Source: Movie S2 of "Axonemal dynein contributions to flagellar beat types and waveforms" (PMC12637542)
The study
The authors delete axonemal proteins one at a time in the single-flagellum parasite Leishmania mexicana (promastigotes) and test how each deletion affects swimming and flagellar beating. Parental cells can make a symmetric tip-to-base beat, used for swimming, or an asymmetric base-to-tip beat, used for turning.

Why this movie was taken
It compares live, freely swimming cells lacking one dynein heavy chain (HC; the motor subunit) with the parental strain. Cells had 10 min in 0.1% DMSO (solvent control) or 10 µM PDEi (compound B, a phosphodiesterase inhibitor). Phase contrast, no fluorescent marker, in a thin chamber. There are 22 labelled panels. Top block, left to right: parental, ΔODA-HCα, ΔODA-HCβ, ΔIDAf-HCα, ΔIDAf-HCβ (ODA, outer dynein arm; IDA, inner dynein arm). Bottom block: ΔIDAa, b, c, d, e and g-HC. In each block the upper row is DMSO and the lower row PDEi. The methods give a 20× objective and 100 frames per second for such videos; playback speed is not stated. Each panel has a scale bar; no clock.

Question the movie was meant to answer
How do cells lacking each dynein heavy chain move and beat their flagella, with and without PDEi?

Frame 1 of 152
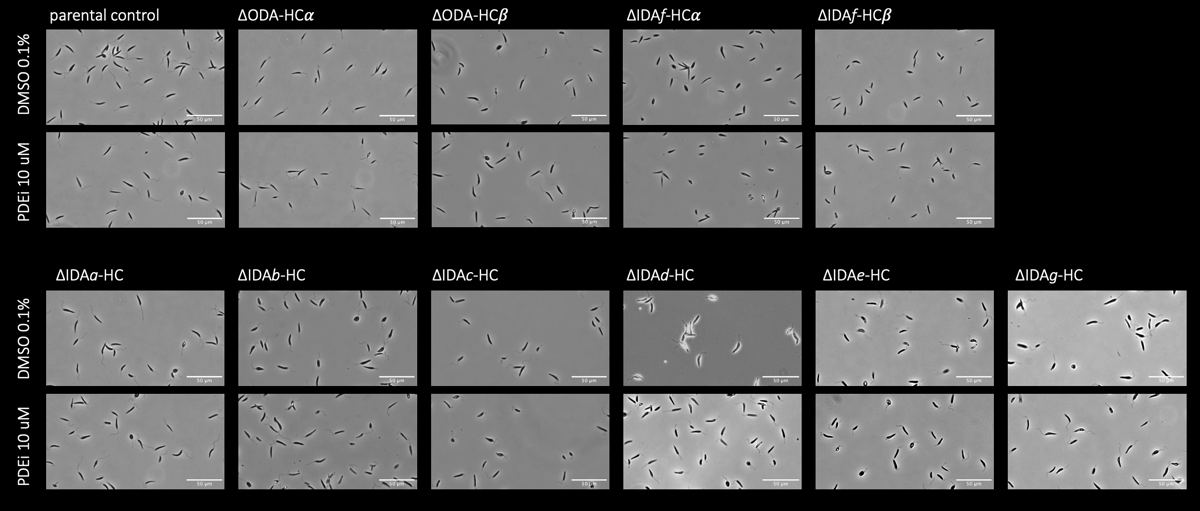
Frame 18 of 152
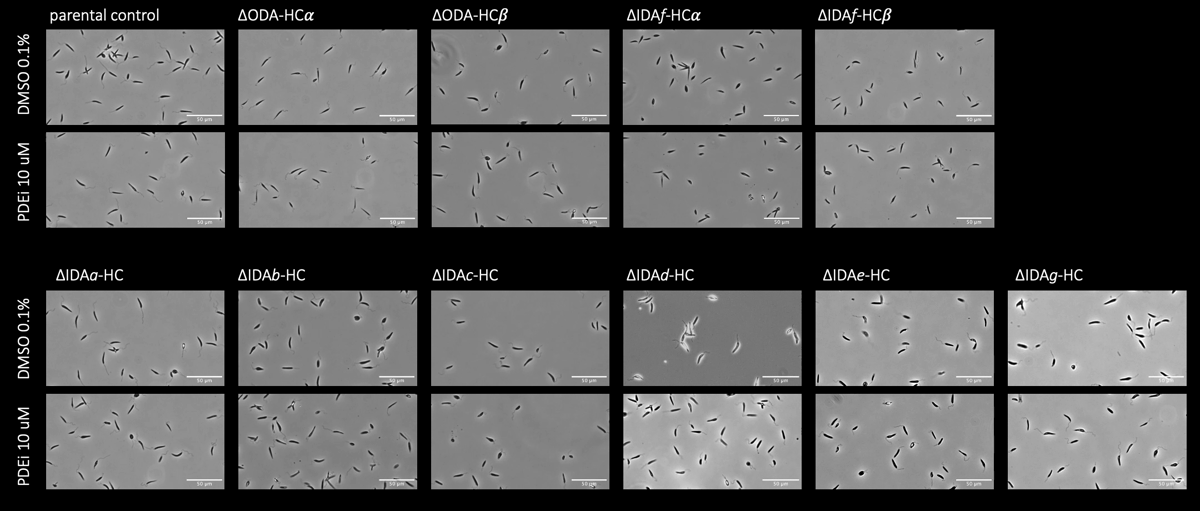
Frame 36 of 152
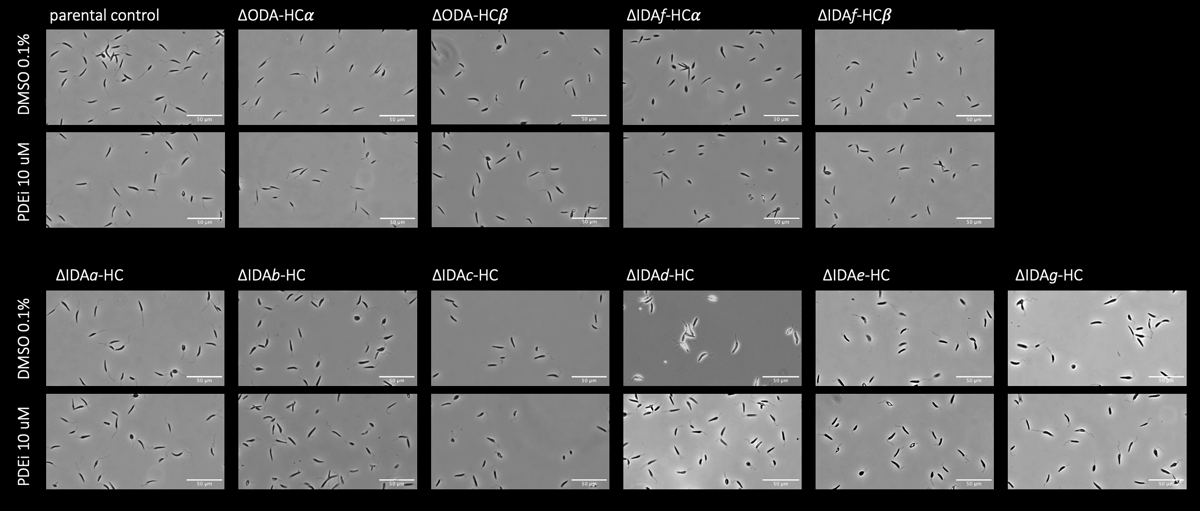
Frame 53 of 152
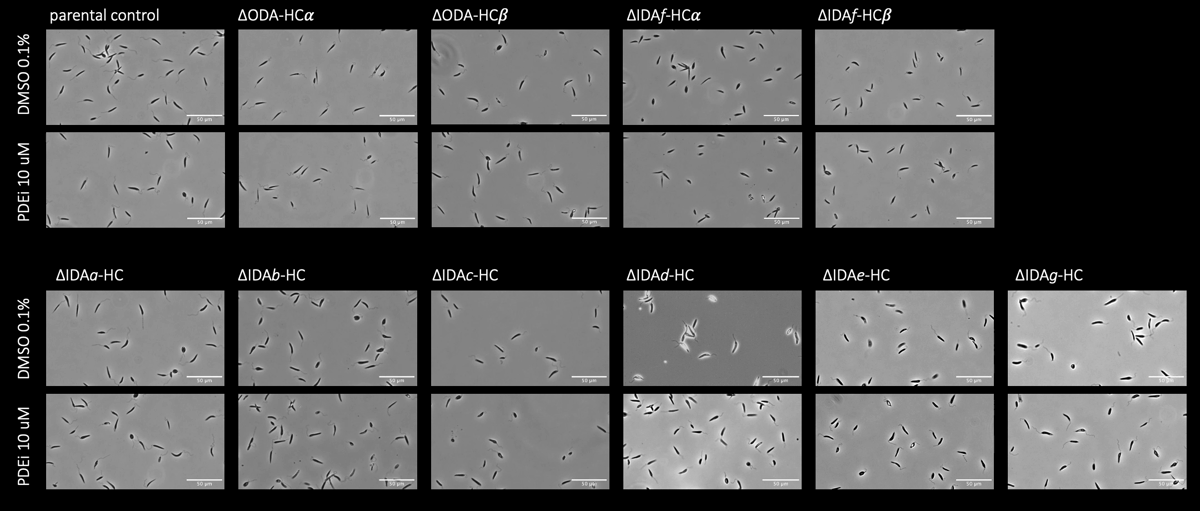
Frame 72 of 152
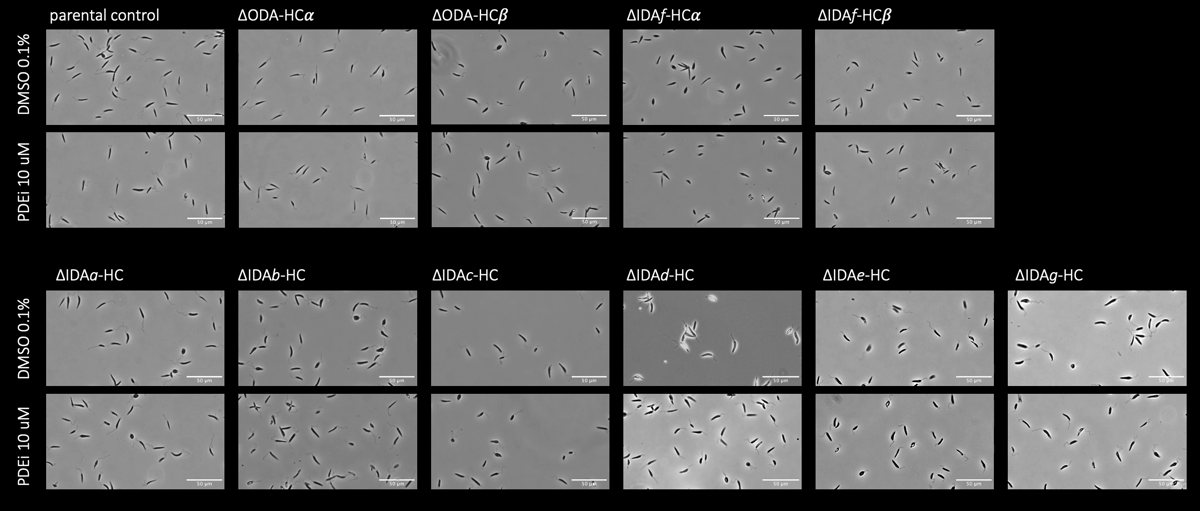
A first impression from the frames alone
A ΔIDAd cell turns one way through about half a circle while creeping round a tight arc. Seen: the cell goes from upright, through horizontal, to nearly upright again. The sampled frames show no reversal, and its hooked flagellum leads. Its body shifts by only roughly one body length or somewhat more, while bright neighbours keep their places, so whole-field flow is unlikely. Known: random rotation has no preferred direction and should be small for a body this long over seconds. Inference: the axoneme makes a weak but steadily biased bend, so losing IDAd may remove speed and symmetry rather than all bending. The curved body, apparently concave toward the inside of the turn, may help set the arc.

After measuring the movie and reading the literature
A mutant parasite swims half a tight circle
One Leishmania cell lacking the motor IDAd swam flagellum-first, with its flagellum beating strongly, through about half a tight circle in one direction; cells lacking other single motors in the same movie did this too, and why the path curves was not tested.

The movie cannot say whether IDAd loss causes this turning: only three ΔIDAd DMSO cells could be tracked, there are no dead cells, and the wave direction of the beat is not readable at this sampling.

The turning itself is real, in one cell. It rotates 174-178° over 152 frames at a nearly constant 1.18° per frame, without reversal. Its centre follows an arc of about 9.6 µm radius, flagellum first. A stuck neighbour does not turn, and calculated Brownian rotation is only 4-11°.

The first reader was right that this is active, one-way turning and that the body is concave to the inside. The weak fixed bend is wrong for this cell: in consecutive frames the flagellum changes shape and the body wags strongly, changing sign 90% of the time. It resembles the ordinary swimming beat that the paper counts in about 60% of ΔIDAd DMSO cells (Fig. 4e). The second moving ΔIDAd cell does have a nearly straight, little-moving flagellum, and turns 56° the other way on screen, so a weak-bend mechanism remains possible there.

Circling is not unique to ΔIDAd. In the same movie one ΔIDAc track turns 520°, two ΔIDAa tracks nearly 190° or more, and one ΔIDAb track 180°; 2 of 12 parental tracks make steady turns above 60°, at wider radius. 

Why the path curves is inference. Among DMSO swimmers tracked for at least 80 frames, turning per distance follows signed body bend (rho 0.79, 21 of 26 same sign); in all DMSO swimmers it is weaker (rho 0.56, 25 of 36). Against it: parental cells alone are not significant (9 of 12, P=0.24), nor strongly bent bodies (17 of 26, P=0.15), nor all tracks with inhibitor (26 of 45, P=0.12); PDEi tracks agree in only 1 of 9, short DMSO tracks in 4 of 10. The 80-frame filter was chosen afterwards, and tracks can be fragments. Body shape, an oblique flagellum base and wall effects are not separated.

The paper reports lower ΔIDAd directionality (Fig. 2b) and draws curved tracks for parental and mutant strains (Extended Data Fig. 4b). PMC8238501 already attributes helical swimming in wild-type L. mexicana to irregular body shape; PMC6615630 describes curving wild-type paths. What is left as new is a tentative two-dimensional association in this one movie. The deciding test: measure body bend, flagellum exit angle, static flagellar curvature and arc together in the original 100 Hz files, in many parental, ΔIDAd and killed cells.

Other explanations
(1) Static bend or oblique exit at the flagellum base, with body bend only accompanying it: 0.22. For: the mean flagellum lies oblique to the body. Not separable here.
(2) Wall hydrodynamics in the thin chamber: 0.11. Untested; no height information.
(3) IDAd loss leaves a weak, biased axonemal bend (first reader): 0.12. Against 'weak': strong frame-to-frame beat; Fig. 5b average angle for ΔIDAd not raised; the same turning in other strains. For: the second moving ΔIDAd cell has a nearly straight, little-moving flagellum and still turns steadily; ΔIDAd speed per frame (0.20) is lower than the parental median (0.58), and its turning (1.15°/frame) exceeds the parental median (0.22), though not its maximum (1.55). IDAd as cause is untested.
(4) Asymmetric base-to-tip turning beat: 0.08. For: the inferred 35°/s lies within the reported parental turning range (45±25). Against: fast wag, flagellum-first progress on a circle, whereas that beat is ~3.6 Hz in parental and slower in ΔIDAd with PDEi. Wave direction not read.
(5) Brownian motion, drift or flow: 0.02.

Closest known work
Nearest: PMC8238501 (opened): L. mexicana procyclic promastigotes swim in meandering helical paths in 3D; authors attribute helical swimming to small asymmetries or irregularities of cell body shape, with no population handedness. Same: body shape proposed to curve the path. Left as new: only a tentative per-track, two-dimensional association between body bend and turn direction in DMSO swimmers of this movie, not significant in parental cells alone.
PMC6615630 (opened): wild-type promastigotes follow curving paths; many mutants have lower directionality. 
PMC7595685 (opened): symmetric beat has near-straight static curvature, asymmetric beat has large static curvature; some bodies slightly curved. 
PMC6333917 (opened): notes limited body curvature; models a straight body. 
PMC8249298 (not opened, abstract): asymmetric planar sperm beat gives circular paths.

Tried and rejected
First tracking pass returned nothing (thresholds too strict), redone in a check. Flagellum lateral-position trace failed from low contrast. Per-panel beat spectra did not settle frame rate or true beat frequency. Body-curvature test: all tracks n=45 rho 0.24 P=0.12; |kappa|>0.02 n=26 rho 0.29 P=0.15; parental DMSO n=12 rho 0.37 P=0.24. Individual counter-examples: a parental track turning 1.56°/frame with an almost straight body of opposite sign to other fast parental turners, and a ΔIDAe track turning 1.36°/frame away from its bend. PDEi disagreement could reflect backward swimming flipping the sign, but this was not checked. ΔIDAd versus parental could not be compared (3 tracked ΔIDAd cells).

